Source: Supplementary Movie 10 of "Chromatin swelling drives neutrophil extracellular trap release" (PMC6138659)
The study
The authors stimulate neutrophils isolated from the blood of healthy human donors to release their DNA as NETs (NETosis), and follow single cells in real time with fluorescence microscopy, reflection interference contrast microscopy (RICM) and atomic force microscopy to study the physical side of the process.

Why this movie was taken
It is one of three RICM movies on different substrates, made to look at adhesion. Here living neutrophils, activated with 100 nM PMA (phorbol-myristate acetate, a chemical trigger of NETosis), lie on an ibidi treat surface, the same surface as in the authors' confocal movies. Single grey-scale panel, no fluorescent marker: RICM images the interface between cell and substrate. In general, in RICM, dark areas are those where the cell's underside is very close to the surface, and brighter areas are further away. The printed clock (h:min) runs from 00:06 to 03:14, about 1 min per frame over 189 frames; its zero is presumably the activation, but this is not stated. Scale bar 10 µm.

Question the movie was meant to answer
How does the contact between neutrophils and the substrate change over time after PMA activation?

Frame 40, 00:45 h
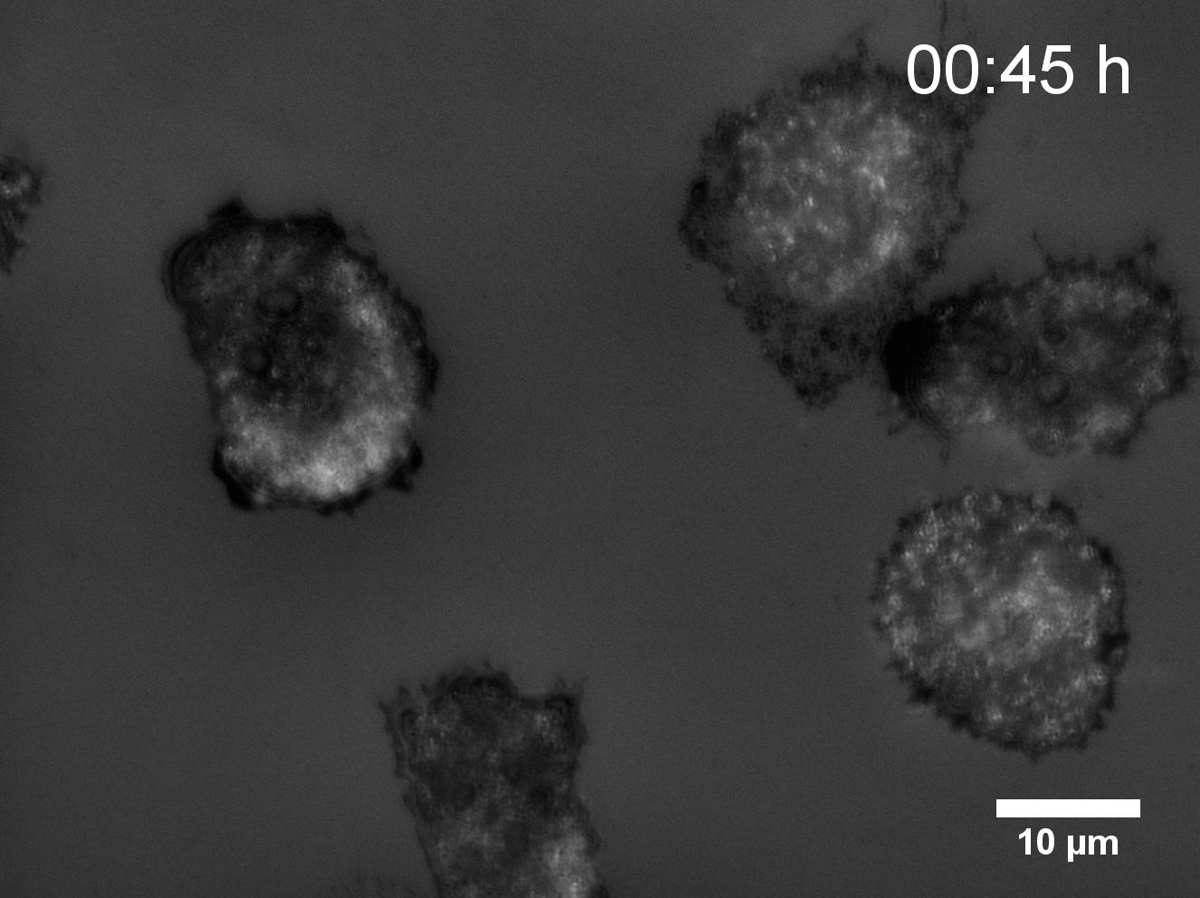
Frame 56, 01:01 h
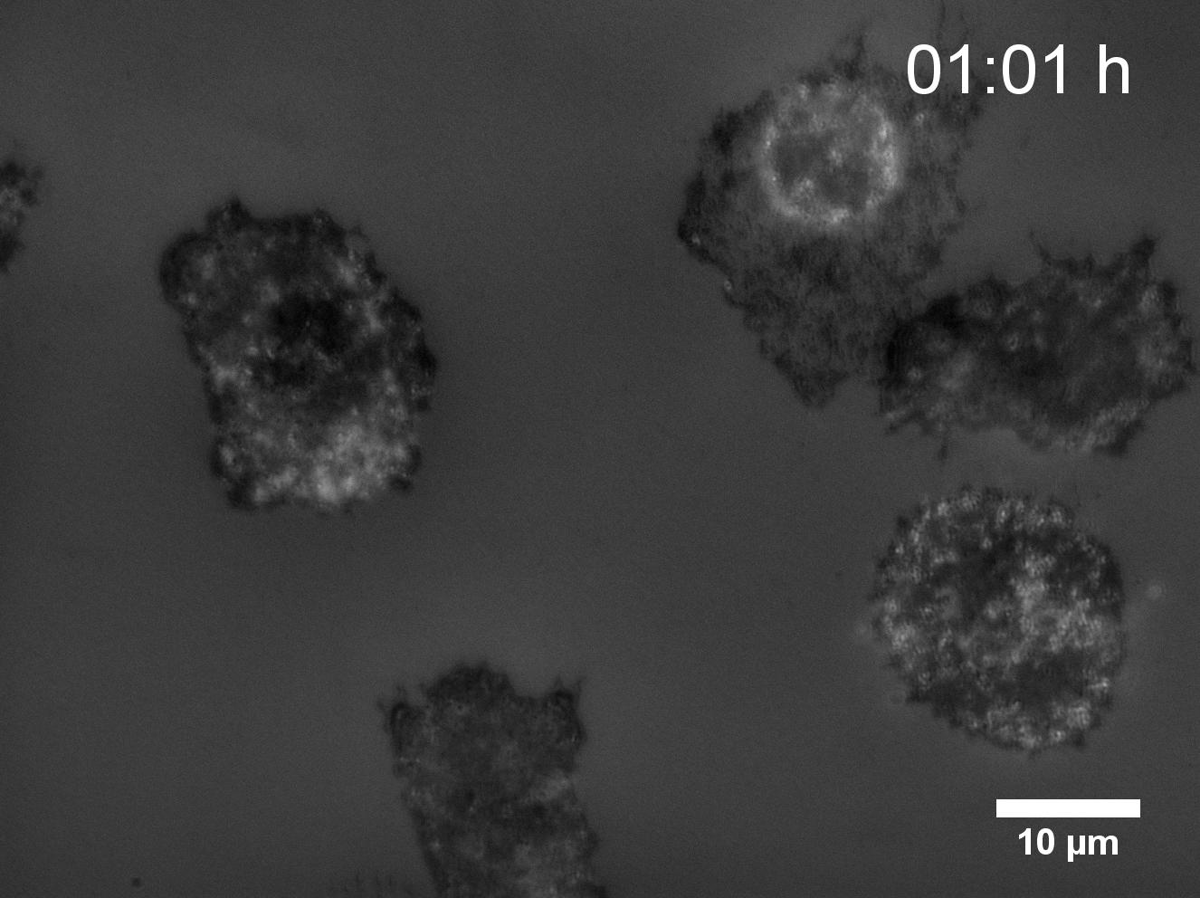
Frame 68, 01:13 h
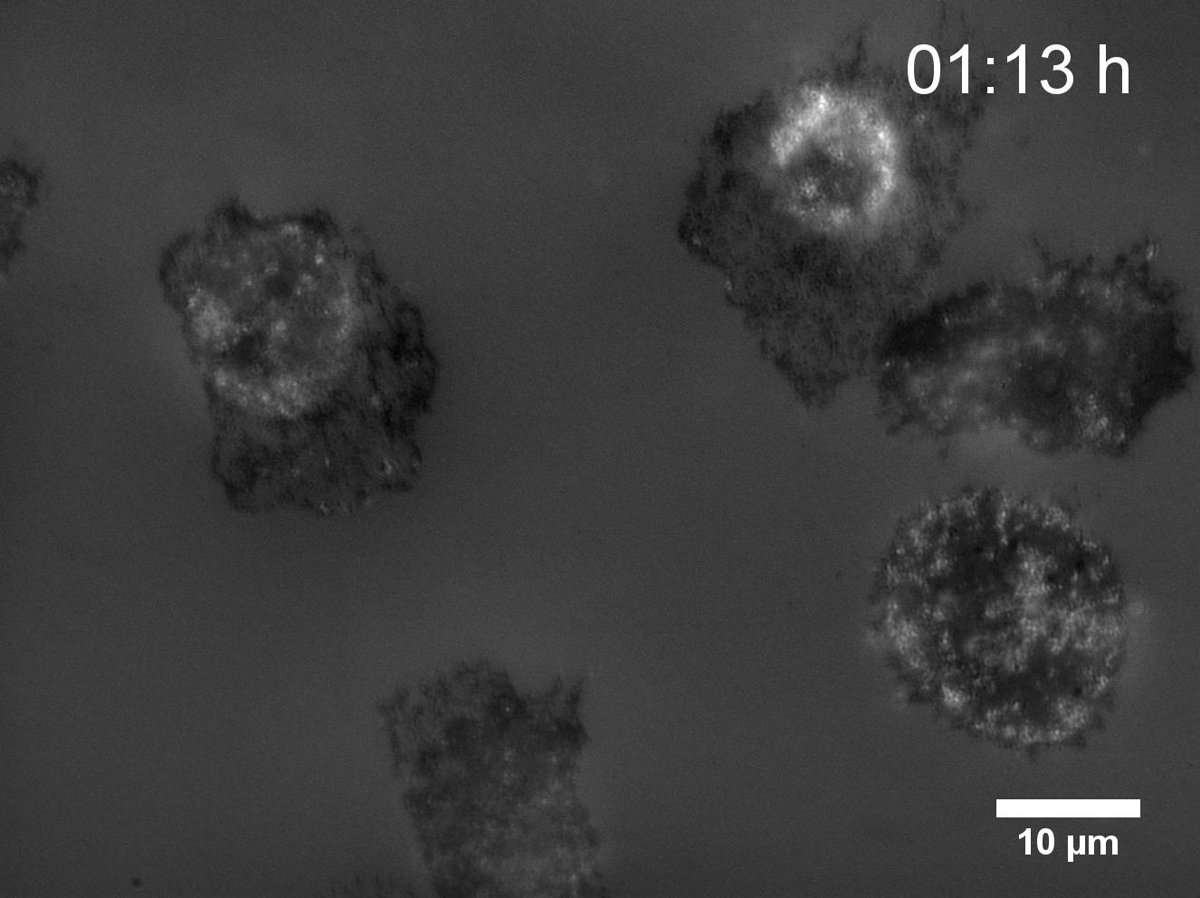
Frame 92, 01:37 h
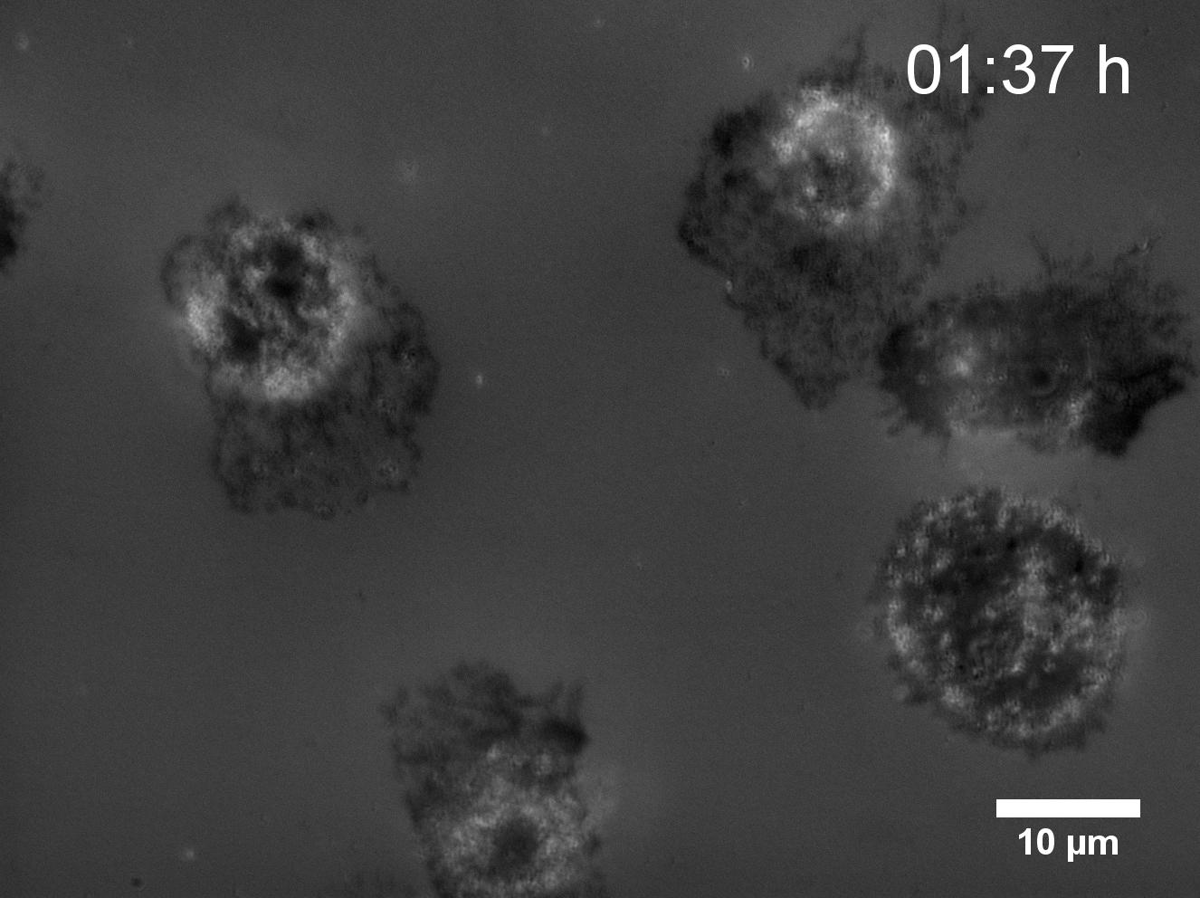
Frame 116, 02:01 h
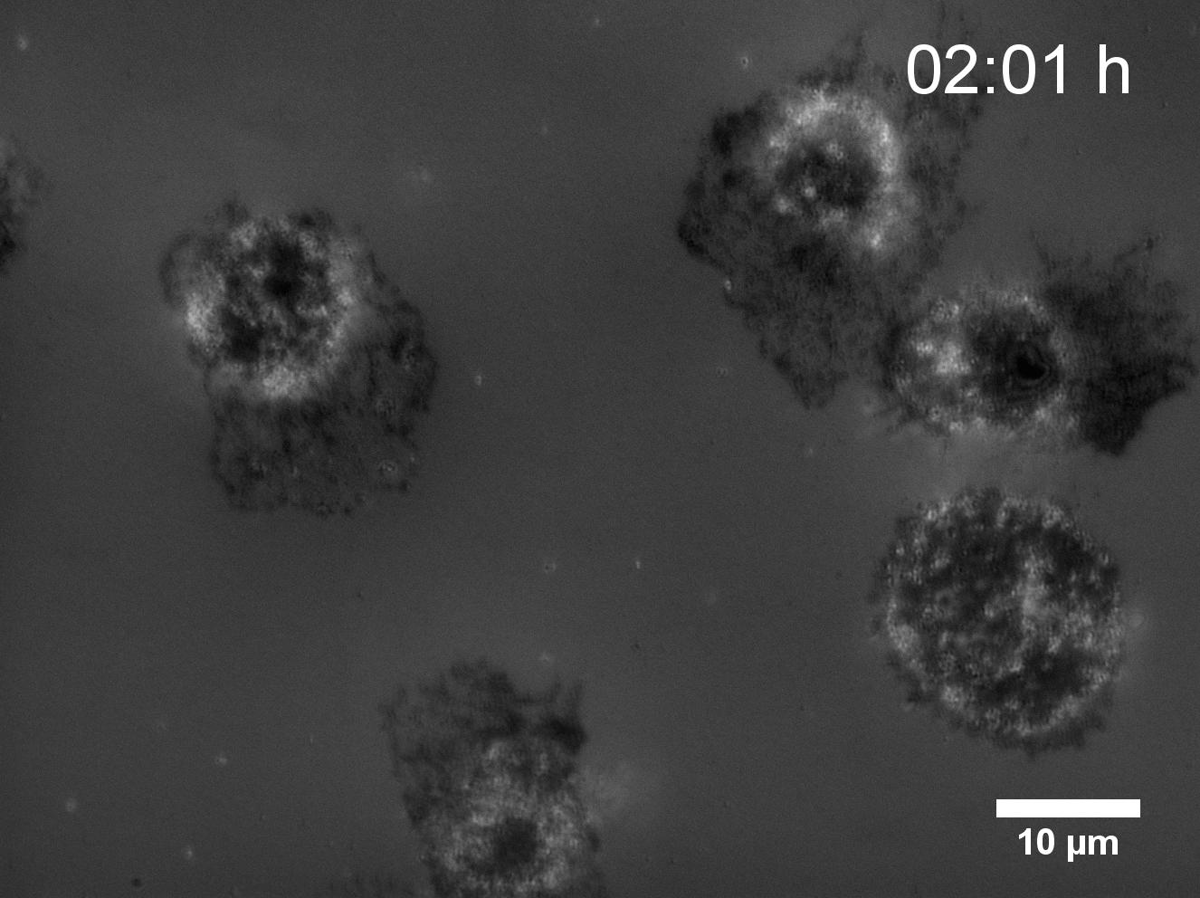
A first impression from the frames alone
All-or-none contact switch within one frame in four cells, at four different times, followed by near-stillness. Seen: after rounding, each body changes its whole basal pattern within about one minute (rim lifts, centre often darkens), while neighbours do not change in the same frame, so focus is not the cause. Afterwards the pattern is almost frozen. Inference: a mechanical failure such as plasma membrane rupture with pressure loss, readable label-free from the contact plane. Alternatives are a sudden cortex-membrane detachment or snapping of the last adhesion under the rim. The background does not describe such a step.

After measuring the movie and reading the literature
Some dying neutrophils' footprints switch within one minute
In 4 of 5 neutrophils measured in this movie, and 5 of 13 in its two sister movies, the contact pattern under the rounded body changes sharply within a single one-minute frame while neighbours do not; the cause may be bursting of the cell membrane, but that was not tested in these movies.

First, what is missing. The decisive test, a DNA or membrane dye in the same cells as RICM, is not available for these movies, and the indirect tests are mixed. Membrane rupture is therefore an inference.

A neutrophil making a NET spreads, rounds up as its chromatin swells, then bursts. Does its footprint register the burst? In Movie 10, 4 of 5 measured cells reorganise their contact pattern between two one-minute frames: upper at 68, left at 87, lower at 90, elongated at 109. The change is 3.0-6.1 times the local norm, with other cells at 0.83-1.42. Background and registration are steady, and membrane left beside the bodies barely changes. Motion then halves, though it was already falling and also falls, by less, in the step-free cell. 'All-or-none' is too strong: the upper cell steps twice and the left cell's switch is modest.

On other substrates the clear step appears in 5 of 13 cells: 4 of 7 on PLL, 1 of 6 on glass; others are weak, confounded or absent. In total 9 of 18 cells step clearly, and 8 of those 9 quieten.

Is it rupture? In confocal Movie 1, 3 of 6 cells show a membrane jump with a chromatin jump, one with uncertain timing. In the one cell inspected frame by frame (Movie 2), the outline snaps at 33-34, DNA is outside from 34, and the outline then hardly moves. But one cell is unclear, and in two the chromatin jump comes without a large membrane jump. Free particles rise at 2 of 4 clear steps on PLL, fall at another, rise similarly at some other frames, and show no burst in the step frame at any of the four Movie 10 steps. I put rupture at about 60%. Recoil or adhesion snapping of an intact body is the chief rival: in Movie 2 the body contracts one frame before DNA is seen outside.

The paper reports rupture itself and shows RICM stills with chromatin 20 min apart (Supplementary Fig. 4); in the text and reviews I read, RICM serves adhesion, rounding and left-behind membrane. Supplementary Fig. 12 and the main figures were not viewed. The nearest outside result I opened is interference imaging of ethanol-killed HeLa cells. What is left as new is the one-frame footprint step in single neutrophils; its meaning needs RICM with an impermeant DNA dye at seconds resolution.

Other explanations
1. Snapping of last adhesions or recoil of an intact body, about 20%. For: the elongated cell rounds as it switches; the confocal body contracts one frame before DNA is seen outside (33 v 34); 2 of 6 confocal cells leak without a jump. Against: does not by itself explain the quieting.
2. Cortex detachment or permeabilisation before gross rupture, changing reflectivity, about 13%. For: the left cell largely keeps its layout (0.94); the upper cell has two steps. Not separable without a dye.
3. NET bulging beneath or beside an already ruptured cell, about 5% as the general cause; more plausible for the upper cell's second step at 96.
4. Focus, stage or light jump, under 2% for the four Movie 10 steps: flat background, shift <=0.3 px, unaffected neighbours. It does affect frames 32 and 48, and Movie 11 frames 188-191.

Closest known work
Nearest opened: PMC6138659 (source): rupture and NET release at t3 by fluorescence, AFM force until rupture, RICM stills overlaid with chromatin. Left as new: the one-frame step in the RICM footprint of single cells, and its timing.
Nearest opened outside it: PMC12384366 (by keyword): interference-reflection-like imaging of ethanol-killed HeLa cells, membrane damage from 4 min and later loss of adhesion structure. Same idea of reading lysis at the contact plane; different cell and trigger, and the outline disappears rather than staying.
PMC6781793 (opened by keyword): RICM of fixed neutrophils, no dynamics. PMC4471680 (opened by keyword): elastase arrests actin dynamics just before nuclear decondensation, an earlier cause of lost motility.
Abstract openings only: PMC6294780 (pyroptosis events before rupture), PMC7689246 (bio-impedance of NET formation). PMC7132277 (Thiam 2020): attempted, not available, so its order of events was not checked.

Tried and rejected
Focus, drift or light as cause of the four steps: rejected. Upper-cell peak at 109 in the wide box: came from the overlapping elongated cell; 1.42x in the tight box. Particle counts as proof of content release: rejected as proof; 2 of 4 in Movie 11, 0 of 4 in Movie 10, detector insensitive in Movie 9. Confocal match as a general rule: rejected; 3 of 6 for, 1 unclear, 2 against. Quieting as caused only by the step: rejected; the step-free round cell also quiets, and Movie 11's cell at 227 hardly does.

